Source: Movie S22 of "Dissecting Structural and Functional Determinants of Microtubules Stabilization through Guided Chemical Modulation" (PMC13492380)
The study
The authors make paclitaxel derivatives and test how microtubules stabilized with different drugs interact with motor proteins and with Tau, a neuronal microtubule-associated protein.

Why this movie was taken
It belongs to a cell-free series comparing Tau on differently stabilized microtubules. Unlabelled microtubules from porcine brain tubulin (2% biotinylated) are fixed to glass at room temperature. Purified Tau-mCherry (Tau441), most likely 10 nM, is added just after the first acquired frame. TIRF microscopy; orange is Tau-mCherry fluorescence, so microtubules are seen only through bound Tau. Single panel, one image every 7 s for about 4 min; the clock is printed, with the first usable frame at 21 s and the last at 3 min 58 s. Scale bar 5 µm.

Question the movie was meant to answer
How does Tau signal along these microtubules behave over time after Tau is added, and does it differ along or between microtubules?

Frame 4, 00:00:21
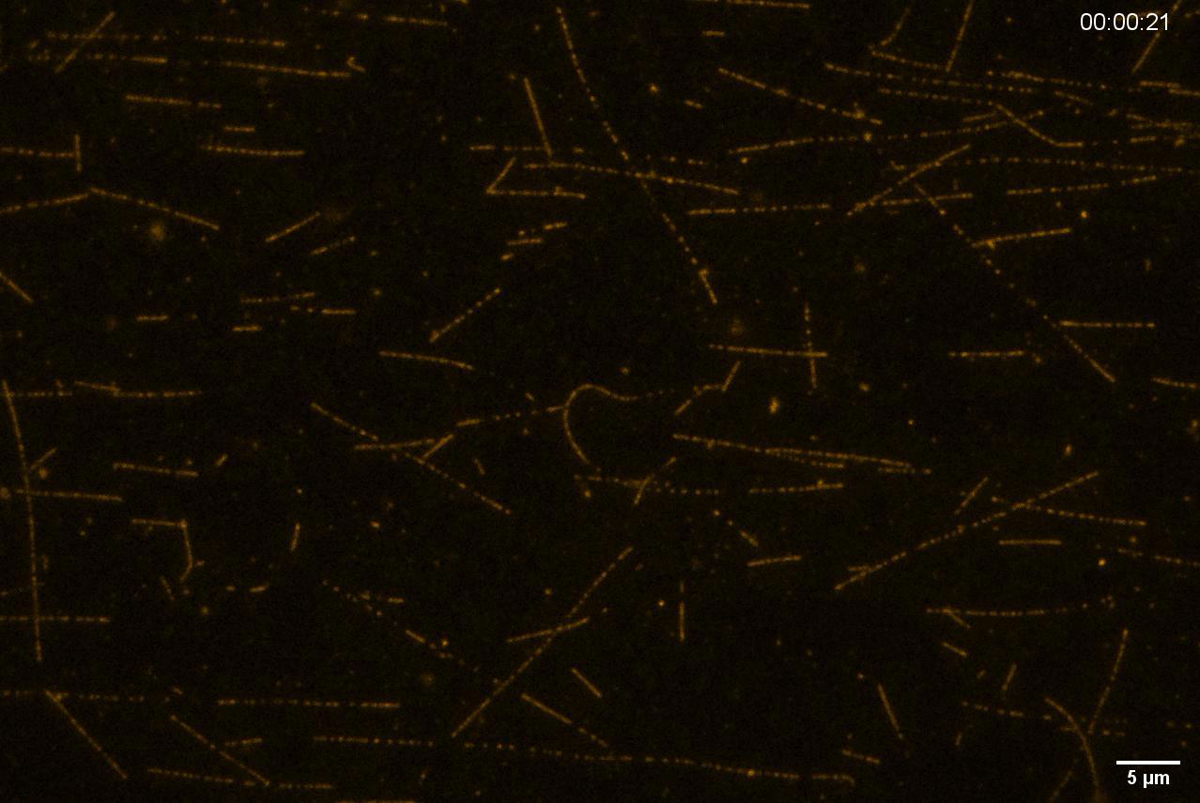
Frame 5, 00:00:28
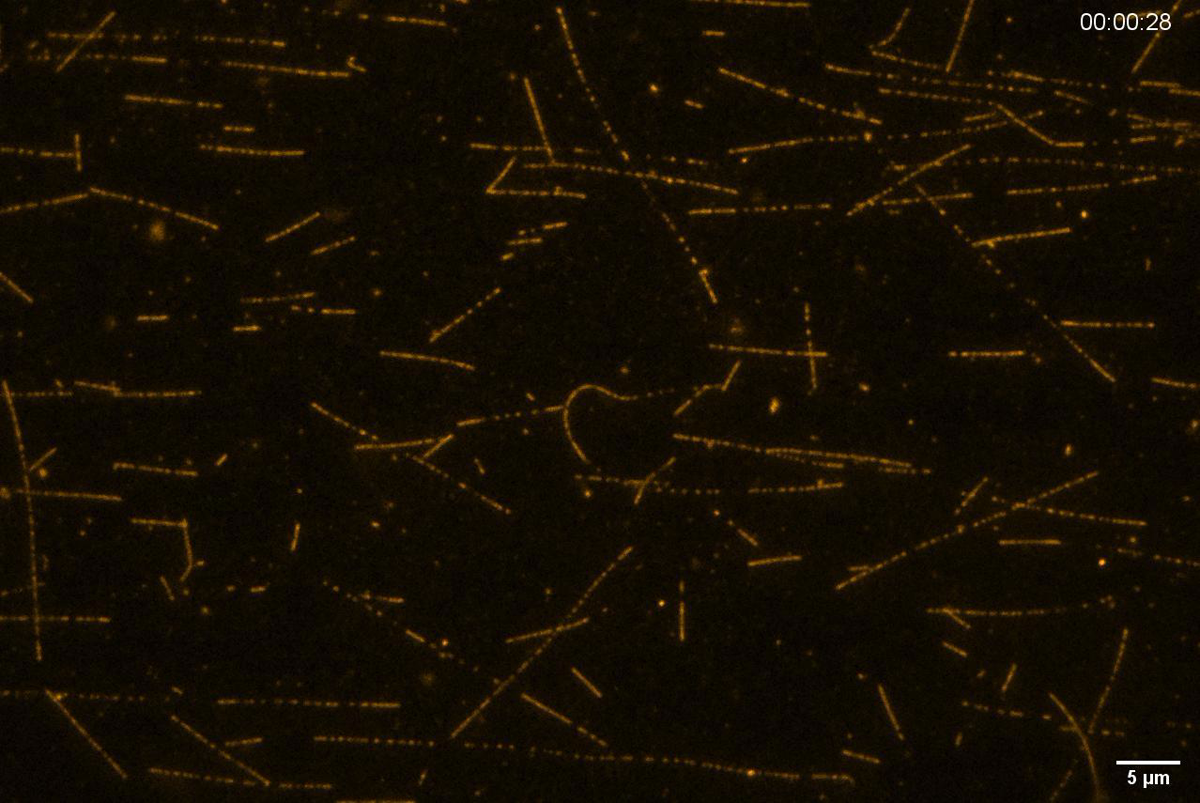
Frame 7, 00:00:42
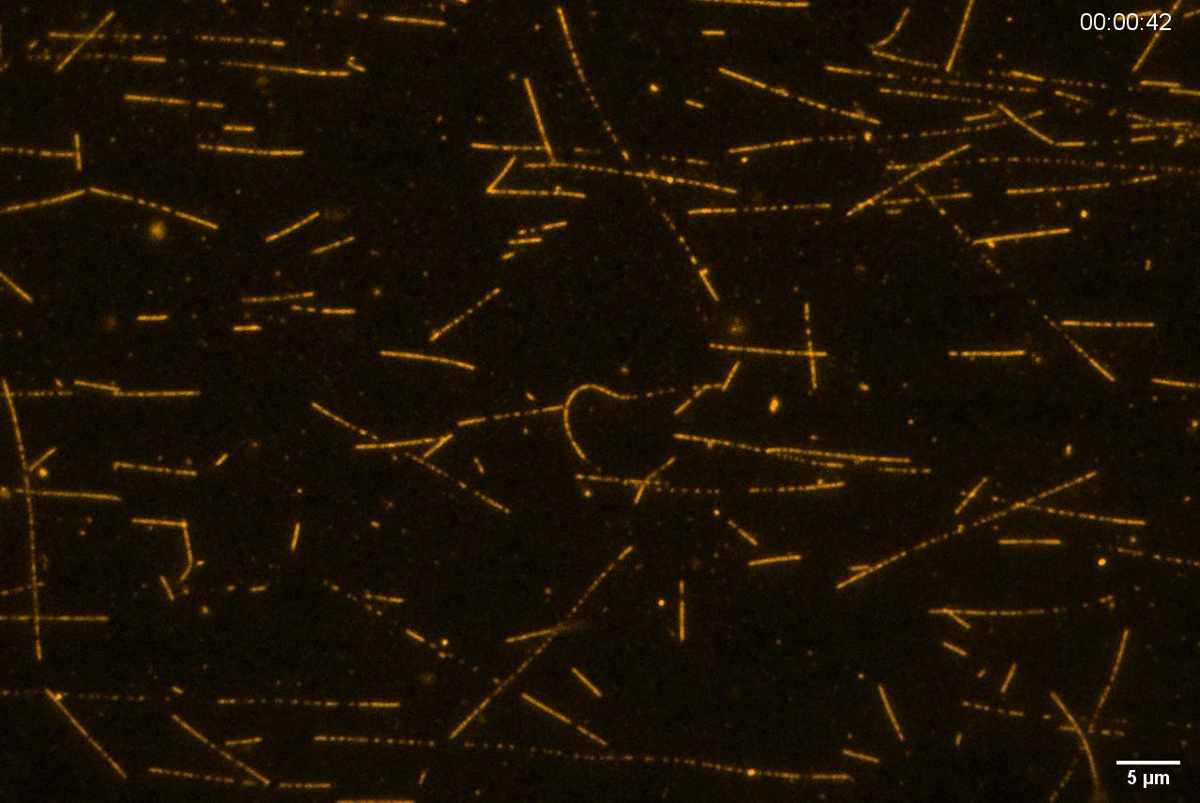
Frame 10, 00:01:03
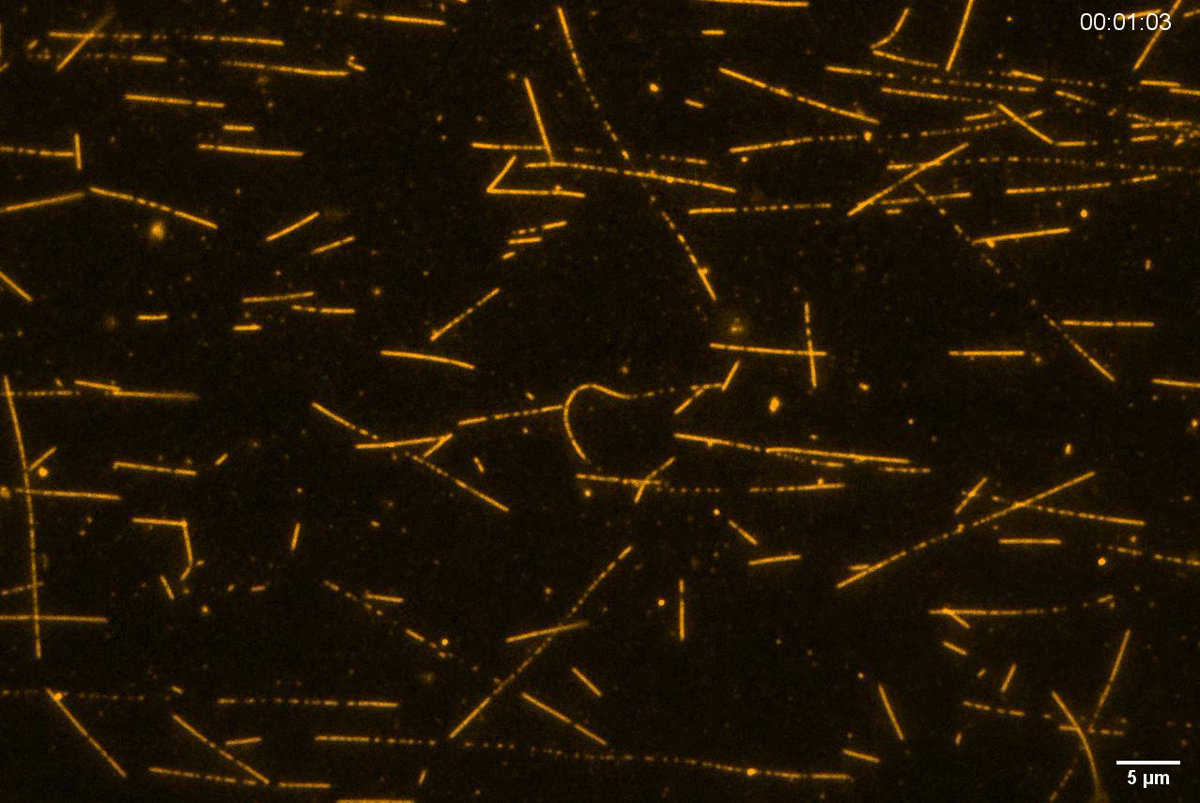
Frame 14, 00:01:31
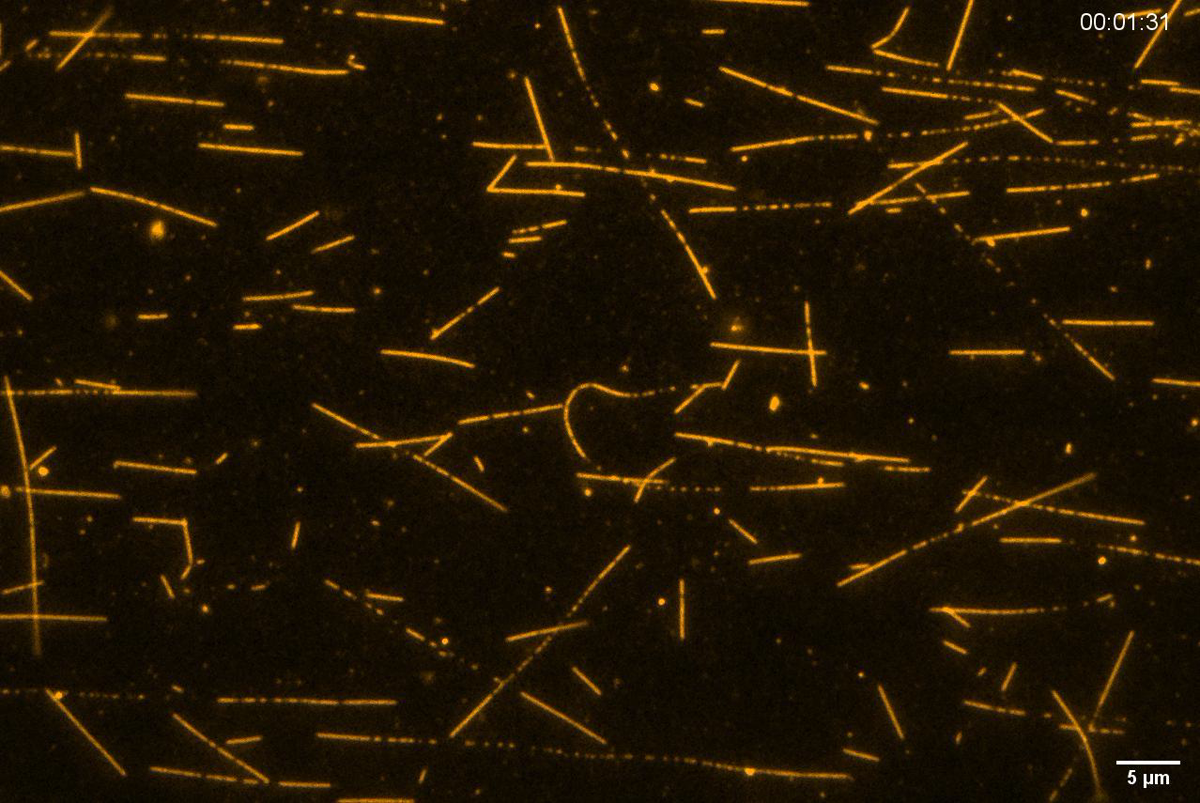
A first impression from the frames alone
Tau-resistant lattice tends to be internal, while dense Tau often occupies a stretch reaching a visible filament end. Frames: the bottom microtubule is dense on both sides of a spotted middle. The upper-right diagonal is dense at its lower end and dashed near its upper end, with a nearly empty middle. The lower-left horizontal is dense on one side and dashed on the other, the left-hand diagonal of the crossing pair is dense toward its lower right end, and the beaded upper-right filament is denser at its left end. Most of these boundaries stay put or creep slowly. Inference: filament ends may be freer to change lattice spacing than middles held by several biotin anchors, or the luminal drug may exchange faster near open ends. Alternatively, these filaments may be end-to-end annealed pieces with different lattices. The notes treat the heterogeneity as local and do not consider an end-versus-middle rule. The long diagonal at top centre also fills internally, so any rule is not absolute.

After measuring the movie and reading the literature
Tau coats microtubules from their ends inward
In one movie, the dense coat of the brain protein tau formed earlier near the ends than in the middle of 36 of 41 longer microtubules, and most measured ends that moved drew inward as the coat filled in.

What is missing comes first: no second 10 nM movie was examined, nothing here tests the cause, and the only proxy for attachment gave a mixed result.

The reader noticed that Tau-poor stretches tend to be internal and that dense Tau tends to reach an end. In this movie that holds as a statement about time: dense Tau appears earlier near ends.

I traced 59 filaments and measured Tau against distance from the nearest true end. An uncoated tip is invisible and could pass for a shorter filament, but the companion 40 nM movie shows the same field with gaps filled. With those ends, 71% of lattice within 1 um of an end was dense at 42 s, against 7-10% beyond 8 um. The end was denser than the rest in 36 of 41 filaments longer than 8 um, the reverse in 4; dropping five near the reader's examples left 32 of 36. Shuffling within filaments gave 35% expected against 63% observed (p=0.0002). Longer filaments filled later.

The limits matter. At 42 s both ends were dense in only 8 of 28 two-ended filaments and one end in 17; the slower end was not significantly ahead of the middle. By 63 s both were dense in 22. At the last frame the shuffled test is not significant (p=0.15), though the longest middles stay dotted. The true upper end of the reader's diagonal is sparse.

A side result: ends drew inward in 64 of 95 and outward in 2, and shortening grew with length, about 1.2% plus a constant, while glass spots showed no scaling. The tip is defined by Tau itself, and a first edge method disagreed for several filaments, so this is less secure. It would fit Tau compacting the lattice, reported for taxol microtubules (cited in PMC13619133).

My preferred reading, at about 30%, is mechanical: ends can shorten freely and held middles cannot. Of five filaments with stretches that swung in flow, two filled earlier in the loose part, two barely differed and one was opposite. One poorly filled filament did not shorten, but another with a long bare middle did. Older cores, faster drug exchange at ends and plain end nucleation remain open.

The source text, legend and Methods report averages without position; no figure was available to open, and the supplement search for Tau found nothing. Literature searches found no end-first report, but the key earlier envelope papers were closed. Varying biotin density, or cutting microtubules within bare stretches, would decide.

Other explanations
1. Lattice made differently along its length (old core and later-grown ends, protofilament changes, annealed pieces), about 27%. For: dot positions fixed from frame 5, strong differences between filaments, often one end ahead of the other. Against: random annealing alone does not predict a graded end rule; an old-core version survives.
2. Drug exchanges faster near open ends, about 20%. For: gradient over several um. Against: 10 uM drug stays in the buffer. Tau can displace taxol, so this may act with compaction; not separable here.
3. Ends or end defects simply nucleate envelopes that spread, about 18%. For: graded filling. Against: spots appear along the whole filament at frame 5, and some middles stay dotted for 3 min.
4. Artefact (missed bare tips, overlaps, saturation, scaling, drift), below 5% for end-first filling. Against: 40 nM control, crossing masks, threshold-free early frames, registration, within-filament shuffling. For the shortening the risk is higher, because the tip is defined by Tau itself and the two edge methods disagree on several filaments.

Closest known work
Nearest opened: PMC13619133 (keyword passages): cites Siahaan 2022 for Tau displacing taxol and compacting taxol lattices, and for loss of cooperative binding on GMPCPP. Same: envelopes and compaction. Left as new: the timing by distance from the end and its dependence on filament length.
PMC13492380 (opened): same data, no end rule in text.
PMC13128492 (opened at keyword passages): Tau envelopes on immobilized taxol microtubules; nothing on ends in the passages returned.
PMC10505170 and PMC9589210: abstract openings only; isotype-dependent taxol expansion, and Tau patches.
PMC9613621 and PMC6748660 (recalled as Siahaan 2022 and Tan 2019) are not in the open collection. They could already show end-first filling or Tau-driven shortening. Searches 18, 19, 24, 25, 29, 36, 37, 39 found no end-first report.

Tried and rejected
Missed bare tips: tested with the 40 nM movie; one true end (upper-right diagonal) was missed by the reader, most ends are coated.
Dependence on chosen examples: dropping five filaments leaves 32 of 36.
Static end rule at the last frame: not significant by shuffling (p=0.15).
Both ends always leading: rejected at frame 7 (8 of 28).
First edge method for shortening: absurd values for several filaments; replaced by a peak-based edge with a 0.07 um length-independent offset.
Loose versus held stretches: five filaments, mixed.

